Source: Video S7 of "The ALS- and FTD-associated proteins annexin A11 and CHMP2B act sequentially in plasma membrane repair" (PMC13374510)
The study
The authors damage the plasma membrane of cultured human CAL-51 cells (a breast cancer line) with a laser or a pore-forming toxin, and film tagged repair proteins: CHMP2B, a subunit of the membrane-remodelling complex ESCRT-III, and the calcium-dependent membrane-binding annexins ANXA7 and ANXA11.

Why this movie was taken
It uses the bacterial toxin perfringolysin O (PfO, 1 nM) as a second kind of damage besides the laser. Several clips are joined, with title cards. First: live cells stably expressing CHMP2B-L-mEGFP in PfO, with propidium iodide (PI, 160 µg/ml) outside; PI is a nucleic-acid dye that reports entry through a permeable membrane. Arrowheads mark PI entry; scale bar 10 µm. Later clips: cells expressing CHMP2B-L-mEGFP (green) plus ANXA7-mCherry or ANXA11-mCherry (magenta in the ANXA11 clip), given PfO for 5 min, washed and filmed in fresh medium; scale bar 5 µm. Frames every 10 s. The clock in the annexin clips is set by the annexin signal, not by toxin addition. The PI colour was not checked.

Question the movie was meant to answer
After toxin treatment, when and where does PI enter, and how do CHMP2B and the annexins behave in time and position?

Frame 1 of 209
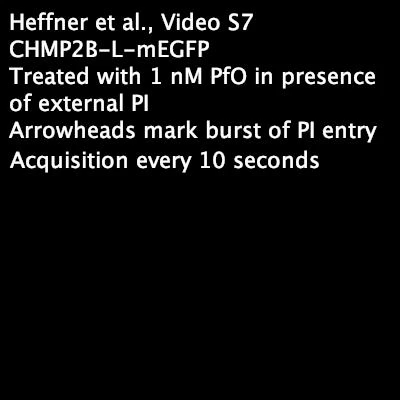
The system is the plasma membrane of cultured CAL-51 cells and the machinery that reseals it, but no cell is visible yet. This frame is a title card announcing 1 nM PfO, external PI and one image every 10 seconds, so it says nothing about whether the membranes are intact.

From other work, PfO binds membrane cholesterol and assembles into rings that insert as pores roughly 25–30 nm wide, large enough to pass ions, small dyes and many proteins. An intact cell keeps cytosolic calcium about ten-thousand-fold below the outside level, so a pore lets calcium rush in. Annexins then bind acidic lipids on the inner leaflet within seconds, while ESCRT-III subunits such as CHMP2B, normally largely soluble in the cytosol, polymerise on the membrane and are thought to pinch off damaged patches.

PI, excluded by intact membrane, brightens on binding RNA or DNA, so a burst would report a breach opening, and its levelling off would suggest resealing. Unlike a laser, the toxin lets pores form at unpredictable places and times. The first clip therefore asks whether CHMP2B-L-mEGFP gathers where PI enters, and how long afterwards. The card's word "burst" suggests sudden, local entry, which the cells have yet to show.

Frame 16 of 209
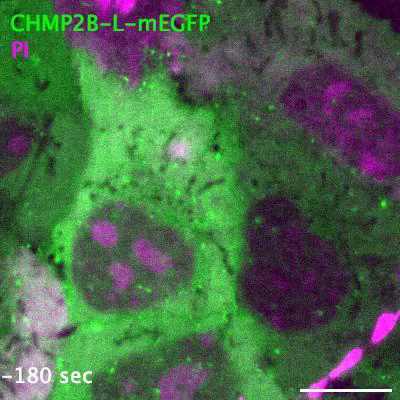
CHMP2B-L-mEGFP is mostly dispersed through the cytosol, the expected reserve state of an ESCRT-III subunit before it polymerises on membrane. It fills the cytoplasm at very different levels from cell to cell, is weaker in nuclei, and leaves out thread-like organelles, probably mitochondria. The few CHMP2B puncta could be endosomal or earlier repair sites; one frame cannot tell.

The cells are not a dye-free baseline, even at −180 s. PI already marks several nuclei, most clearly the nucleoli, whose dense RNA binds it, and one neighbour shows PI throughout its cytoplasm. Some membranes have therefore probably leaked already, to differing degrees, as expected if pores form independently in each cell. What zero on the clock refers to is not stated, so this may not be before toxin.

A compact PI-rich spot lies in the cytoplasm of the brightest CHMP2B cell, but no arrowhead marks it as entry. The intense PI beads between cells may be dye bound to debris.

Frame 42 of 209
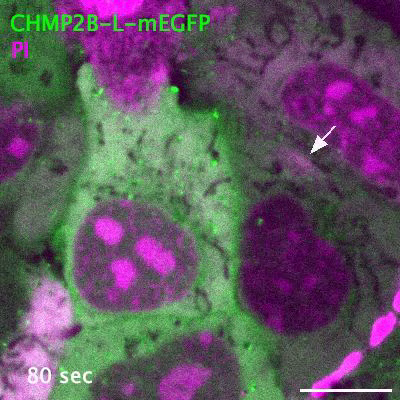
The cells are breached in sudden local bursts, and CHMP2B assembles where PI has come in. Arrows mark four: in the CHMP2B-rich cell, beside its nucleus at −170 s, at one upper corner at 0 s, where the clock reads zero, and at another corner at 30 s; then at 80 s in thin cytoplasm beside the elongated nucleus. At the first three, a CHMP2B focus absent beforehand forms within 10 to 20 s, under 3 µm from the centre of the PI patch, so these are probably ESCRT-III assemblies at wounds rather than passing endosomes. The 80 s site is too new to judge.

Each completed burst peaks within a frame or two and largely disperses over the next 10 to 30 s, as expected if entry stops quickly. CHMP2B outlasts it: the −170 s focus lasts about a minute, and both corner foci are still bright at 80 s. The compact PI spot of −180 s was gone 10 s later, so it was probably another such burst; an unmarked one fills part of the left neighbour at −160 s.

The nucleoli brighten steadily, probably as burst dye settles on RNA, though a slow leak could add. Diffuse CHMP2B dims through bleaching or leakage.

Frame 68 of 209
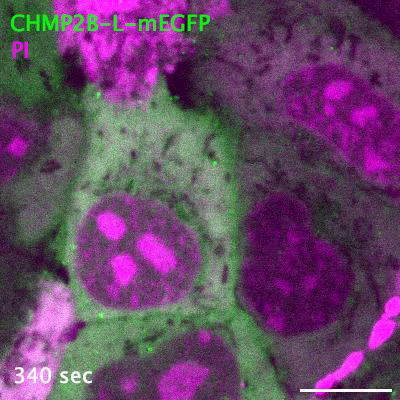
The 80 s burst ends quickly, and CHMP2B visits this site too: PI has mostly dispersed by 90 s and is back to its earlier level by 110 s, while a small CHMP2B punctum, absent at 70 s, sits beside the entry point at 90 and 100 s and is gone by 110 s. This cell holds little CHMP2B, so a brief, weak punctum fits a small wound that resealed, although a passing endosome is harder to exclude here than at the corners. Another short CHMP2B punctum appears a few micrometres away from about 140 s without marked PI.

The CHMP2B-rich cell takes its corner foci apart over minutes. The one after the 30 s burst keeps growing to about 100 s, long after its PI has dispersed, and is mostly lost by 230 s; the one after the 0 s burst fades slowly and is gone by 340 s. ESCRT-III therefore probably stays beyond the main leak, then disassembles or is shed.

Nuclear PI rises little after 80 s, so entry has slowed, though a faint unmarked PI flash near the elongated nucleus at 210 s shows that breaches still open. The heavily PI-filled neighbour above becomes coarse and hollowed by dark spaces, so it has probably failed to reseal and is degenerating.

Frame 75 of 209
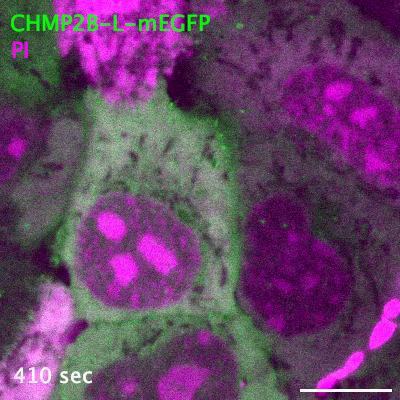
The membranes are mostly holding: PI hardly changes in the surviving cells' nuclei between 340 and 410 s, and no new local burst appears. Because some nucleoli are near display saturation, the paler nucleus beside the CHMP2B-rich cell is the better gauge. It stays dim, so little dye is getting in there, although a slow leak cannot be ruled out.

CHMP2B is still turning over locally. In the CHMP2B-rich cell, a focus at the corner touching the degenerating neighbour is lost by about 370 s, while another, inside the right margin, lasts until at least 400 s and then weakens. From about 390 s, small CHMP2B foci line the upper right edge, so the earlier fading there did not end CHMP2B accumulation. These could be ESCRT-III assemblies at small wounds that admit too little PI to see, or endosomes passing beneath the membrane. With no PI entry beside them, the frames cannot separate these.

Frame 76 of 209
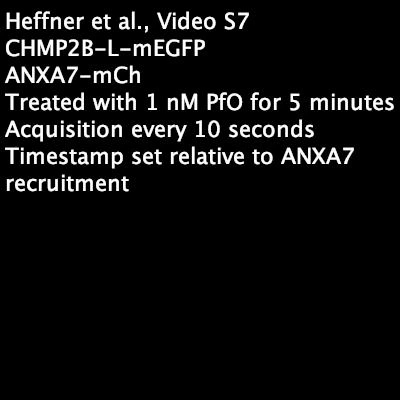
The question now passes to a second set of CAL-51 cells, not yet visible, in which ANXA7-mCherry accompanies CHMP2B-L-mEGFP; this title card ends a PI clip in which CHMP2B puncta followed the marked dye bursts, most clearly in the CHMP2B-rich cell, within 10 to 20 s.

ANXA7 gives a different readout: PI showed dye entry, whereas ANXA7 should bind membrane where calcium rises, even if the pore admits too little dye to see. In other breast cancer cells, ANXA7 works with the calcium-binding protein ALG-2, which helps bring ESCRT-III to wounds [PMC6491720]. If that holds here, ANXA7 should gather at a site just before CHMP2B, and a CHMP2B punctum without ANXA7 would be a weaker candidate for repair, though annexins can also bind internal membranes when calcium rises.

These cells had 5 min of PfO before washing. Toxin already bound can probably still insert, so new wounds may open late. Because zero is set by ANXA7 recruitment, the clock can give CHMP2B's delay behind ANXA7, to about 10 s, but not the time since pore formation.

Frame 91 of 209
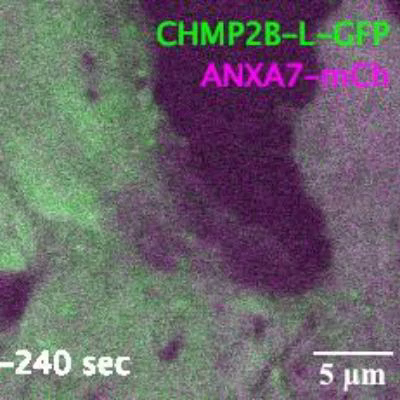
ANXA7 and CHMP2B both appear to be in their dispersed reserve state in these toxin-treated, washed CAL-51 cells. Four minutes before the ANXA7 event that sets the clock, ANXA7-mCherry spreads through the cytoplasm with no clear rim or focus. Because annexins shift to membrane when calcium rises, cytosolic calcium is probably near rest here, whether because no large pore is open or because earlier wounds have already resealed. This is a pre-recruitment baseline, not an untreated one.

CHMP2B-L-mEGFP is also mostly diffuse. The cell on the left is relatively richer in CHMP2B and its right-hand neighbour in ANXA7, so recruitment should be judged against each cell's own starting level. The faint CHMP2B puncta along the left cell's margin have no matching ANXA7 and could be endosomes or noise.

The dark area between these cells is low in both proteins, so its tint is background rather than gathered ANXA7; it is probably a cell-free gap. Small cytoplasmic voids are probably vacuoles.

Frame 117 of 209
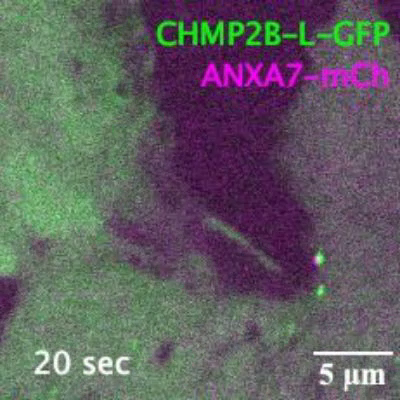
The ANXA7-rich cell marks one point on its margin facing the gap and then assembles ESCRT-III there. At 0 s an ANXA7 focus absent at −10 s stands nearly alone, with only faint CHMP2B beside it; by 10 s CHMP2B is bright on it, and by 20 s the two overlap in a compact focus. Annexin first and CHMP2B within about 10 s is the order expected if a small breach lets in calcium, which pulls ANXA7 onto membrane before ESCRT-III is brought in, though the sequence alone does not prove that one recruits the other. ANXA7 stays diffuse elsewhere, so the calcium rise is probably brief or confined. ANXA7 extends slightly beyond CHMP2B on the gap side, perhaps nearer the plasma membrane, though motion between channel exposures could do this.

A second CHMP2B focus, about 2 µm along the margin, grows from 10 s with little ANXA7, so its cause is open. Earlier CHMP2B puncta in this cell, including one held about 3 µm inside the margin from −50 to 0 s, lack ANXA7 and could be endosomes.

A thin process in the gap, visible since −200 s, carries both proteins without a focus and is probably a protrusion or retraction fibre.

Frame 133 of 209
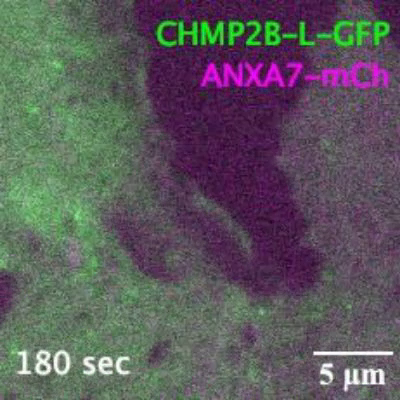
The ANXA7-rich cell takes its margin assembly apart within minutes: the shared focus stays compact and bright to 80 s, weakens abruptly by 90 s, leaves a faint dot at 130 s and is gone by 150 s. Both proteins leave together. This fits a brief calcium signal ending as a small breach reseals, with ESCRT-III then disassembling or being shed with membrane, although there is no PI here to confirm sealing. The nearby CHMP2B focus with little ANXA7 breaks up by about 70 s, its cause still open.

A second site, roughly 7 µm along the same margin, repeats the order: an ANXA7-dominated focus at 50 s contains both proteins by 60 s and is nearly lost by 100 s. ANXA7 probably marks the wound first and CHMP2B follows within about 10 s. The fainter, shorter signal suggests a smaller breach.

From about 160 s the left cell gains CHMP2B puncta, and by 180 s a pale ANXA7 patch lies inside its outline with CHMP2B beside it. It may be a wound on the upper or lower membrane, or an internal membrane.

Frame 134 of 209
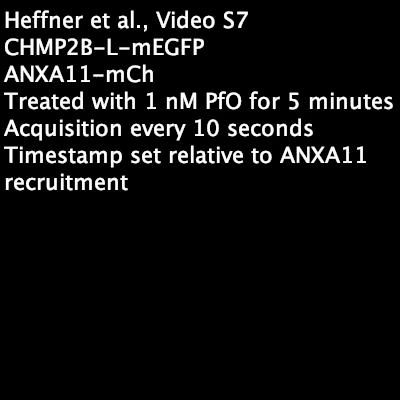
The question moves to a third set of CAL-51 cells, not yet visible, in which ANXA11-mCherry replaces ANXA7-mCherry. The ANXA7 clip ended at 180 s, so whether CHMP2B moved onto the left cell's late ANXA7 patch stays unresolved.

ANXA11, like ANXA7, has a long, flexible N-terminal region that binds ALG-2 in other cells, so either annexin could help link calcium entry to ESCRT-III assembly. If they share this role, CHMP2B should gather on or beside ANXA11 about 10 s after it, as it did at both ANXA7 sites on the margin. ANXA11 also tethers RNA granules to lysosomes elsewhere [PMC6890474], and often enters nuclei, so a spot alone would not prove a wound; a sudden focus at the cell margin would be stronger evidence.

Zero is now ANXA11 recruitment. Because the annexins are filmed in different cells on separate clocks, the movie cannot show which arrives first, only how CHMP2B's timing compares with each.

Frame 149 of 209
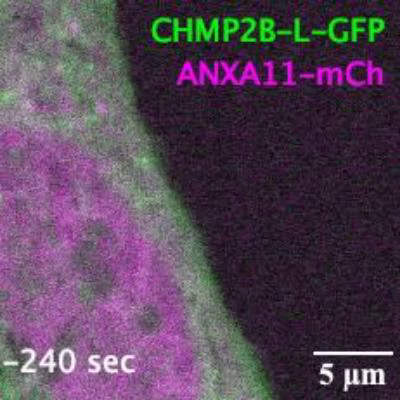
ANXA11 starts from a different reserve than ANXA7 did: in this toxin-treated, washed CAL-51 cell, much of it sits in the nucleus, sparing the nucleoli, with a thinner pool in the cytoplasm. In other cells, a strong calcium rise drives nuclear ANXA11 onto the nuclear envelope. No such rim shows here, nor any ANXA11 focus at the cell margin, so calcium is probably near rest at −240 s, with no large pore open or earlier wounds already sealed. Only the cytoplasmic pool can reach a plasma membrane wound at once.

CHMP2B is mostly cytoplasmic and dominates a narrow band along the free edge. That band is smooth rather than punctate, so it probably reflects ANXA11's scarcity there or a slight channel offset, not ESCRT-III assembly. One small CHMP2B punctum lies just inside this margin without matching ANXA11, and faint ANXA11 specks in the cytoplasm could be lysosomes or RNA granules. Neither marks a wound yet.

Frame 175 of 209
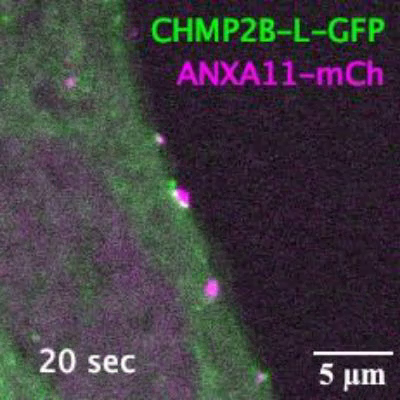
The cell gathers ANXA11 at several discrete points on its free margin, probably separate small breaches where entering calcium drives it onto membrane, and CHMP2B follows at most of them. Recruitment starts before the clock's zero: low on the margin an ANXA11 focus stands alone at −100 s and holds CHMP2B by −90 s, and another near the top edge has ANXA11 at −60 s and CHMP2B by −50 s. At 0 s two more ANXA11 foci appear nearly alone; by 10 to 20 s the brightest has CHMP2B along its cell-facing side and the small one above carries both. A fifth, about 6 µm below the brightest, is new at 20 s and still almost all ANXA11, so it is probably at the stage before CHMP2B arrives.

At the brightest site ANXA11 lies outward of CHMP2B, as ANXA7 did. The channel offset I suspected earlier would shift them the other way, so ESCRT-III may sit at the base of damaged membrane being pushed out, though no shedding is proven.

Nuclear and cytoplasmic ANXA11 each lose about half their signal from −240 to 0 s, in proportion and starting well before the foci, which suggests bleaching rather than depletion by recruitment; leakage remains possible. The nuclear envelope still shows no rim, so calcium probably rises only locally.

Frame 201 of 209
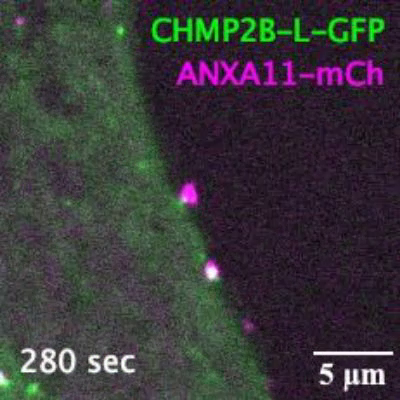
The cell brings CHMP2B to the lower, ANXA11-only site, repeating the annexin-first order: CHMP2B is faint there at 30 s and clear by 40 s, 10 to 20 s after ANXA11 appeared. By 60 s CHMP2B puncta arc along the margin while ANXA11 becomes looser and patchy just inside them. Here CHMP2B lies outward, so the wound may be on the upper or lower membrane and seen partly face-on. By about 180 s both proteins have condensed into one compact focus at the margin that persists to 280 s.

The brightest site shows another course. CHMP2B at its cell-facing base is strongest near 50 s, falls to about half by 130 to 150 s and is only a trace by 230 s, while ANXA11 peaks near 110 s, remains bright and bulges beyond the margin. If the breach has sealed and cytosolic calcium has fallen, ANXA11 should let go; its persistence suggests that it is trapped in extruded, calcium-exposed membrane, although continued leakage could also hold it. The bulge is still at the margin, so scission is unproven.

The small upper focus loses most of its CHMP2B by 60 s, sits just off the margin, and is gone by 150 s, perhaps shed. The focus low on the margin also thins after about 60 s. Nuclear ANXA11 keeps fading without a rim.

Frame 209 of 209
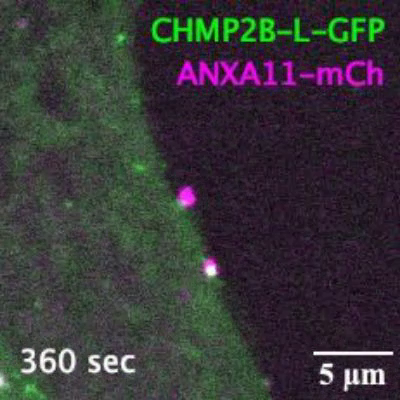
The cell has entered a slow phase: it opens no clear new site on its free margin from 280 to 360 s, and its two main assemblies persist. At the brightest site, ANXA11 stays concentrated in a rounded bulge with only a trace of CHMP2B at its base. This still fits ANXA11 trapped in extruded membrane, but the bulge never detaches, so neither scission nor sealing is shown.

The lower site keeps CHMP2B and ANXA11 together, now for nearly three minutes since they condensed. ESCRT-III may be turning over slowly there, or stuck in membrane that has not been cut off. A faint ANXA11 spot further down the margin is lost by 310 s, through shedding, dispersal or loss of focus.

Late on, a faint ANXA11 spot emerges just inside the margin without CHMP2B; it could be an early wound on the upper or lower membrane, or an internal vesicle. CHMP2B puncta elsewhere lack ANXA11 and are probably endosomes. The nuclear envelope still has no ANXA11 rim, arguing against a strong cell-wide calcium rise.

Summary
CAL-51 cells keep CHMP2B and annexins dispersed in reserve and concentrate them at small membrane sites after PfO. In the PI clip (−180 to 410 s), dye entered in brief local bursts, four of them marked (−170, 0, 30 and 80 s). CHMP2B appeared at each site within 10 to 20 s, as a clear focus at the three in the CHMP2B-rich cell and as a small, two-frame punctum at the fourth. PI patches dispersed in tens of seconds, whereas the CHMP2B foci in that cell lasted from about one to five minutes. Nuclear PI then rose little, while one heavily PI-filled neighbour degenerated, so adjacent cells fared differently.

In the annexin clips, cells gathered the annexin at points on their free margins, probably where calcium entered, and CHMP2B followed about 10 to 20 s later. The main ANXA7 focus appeared at 0 s, gained CHMP2B by 10 s and was gone by 150 s; a second followed the same order from 50 s. The ANXA11 cell made five followed foci between −100 and 20 s; two persisted to 360 s. Annexin binding followed by ESCRT-III assembly, then disassembly or shedding, fits this, but sealing and scission were not shown.

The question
The movie answers most of it. PI entered suddenly and locally, at an edge or in the cytoplasm just beneath the membrane, and each patch faded quickly (arrows in frames 17, 34, 37, 42). CHMP2B gathered beside these entry points in the next one or two frames, so PI entry and recruitment are linked in place and time; the 80 s site is the weakest case. Toxin-addition time is not given.

CHMP2B and each annexin gather at the same marginal sites. The annexin came first by about 10 to 20 s at both ANXA7 sites (frames 115–116, 120–121) and at the ANXA11 sites followed (frames 163–164, 173–175, 175–177). It often lay outward of CHMP2B, but not at the lower ANXA11 site near 60 s. The annexins' order relative to each other, and to PI, cannot be judged because they were filmed in different cells. The study's laser-wound movie shows the same pattern of brief PI entry, a CHMP2B focus by 25 s and fading over minutes.

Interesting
1. CHMP2B outlasts PI entry: after the 30 s burst, its focus grows until about 100 s although the dye patch has dispersed. ESCRT-III may finish or remove already closed membrane rather than stop the first leak. I am confident of the timing, less of the meaning, since PI dispersal is not a direct test of sealing. Adding PI or another dye at set delays, with a calcium sensor, would test it.

2. CHMP2B shrinks to a trace at the base of the brightest ANXA11 site by about 230 s, while ANXA11 stays bright in a bulge to 360 s. ANXA11 may be trapped in extruded membrane. I am confident of the pattern, less of its meaning. Photobleaching the bulge, with a membrane dye and calcium sensor, would test exchange, continuity and leakage.

3. The ANXA7 foci were lost within minutes, whereas two ANXA11 foci lasted longer. The annexins may differ in membrane retention, or the wounds may differ in size. Confidence is low, with one field each; imaging both annexins in one cell, with calcium, would separate these.

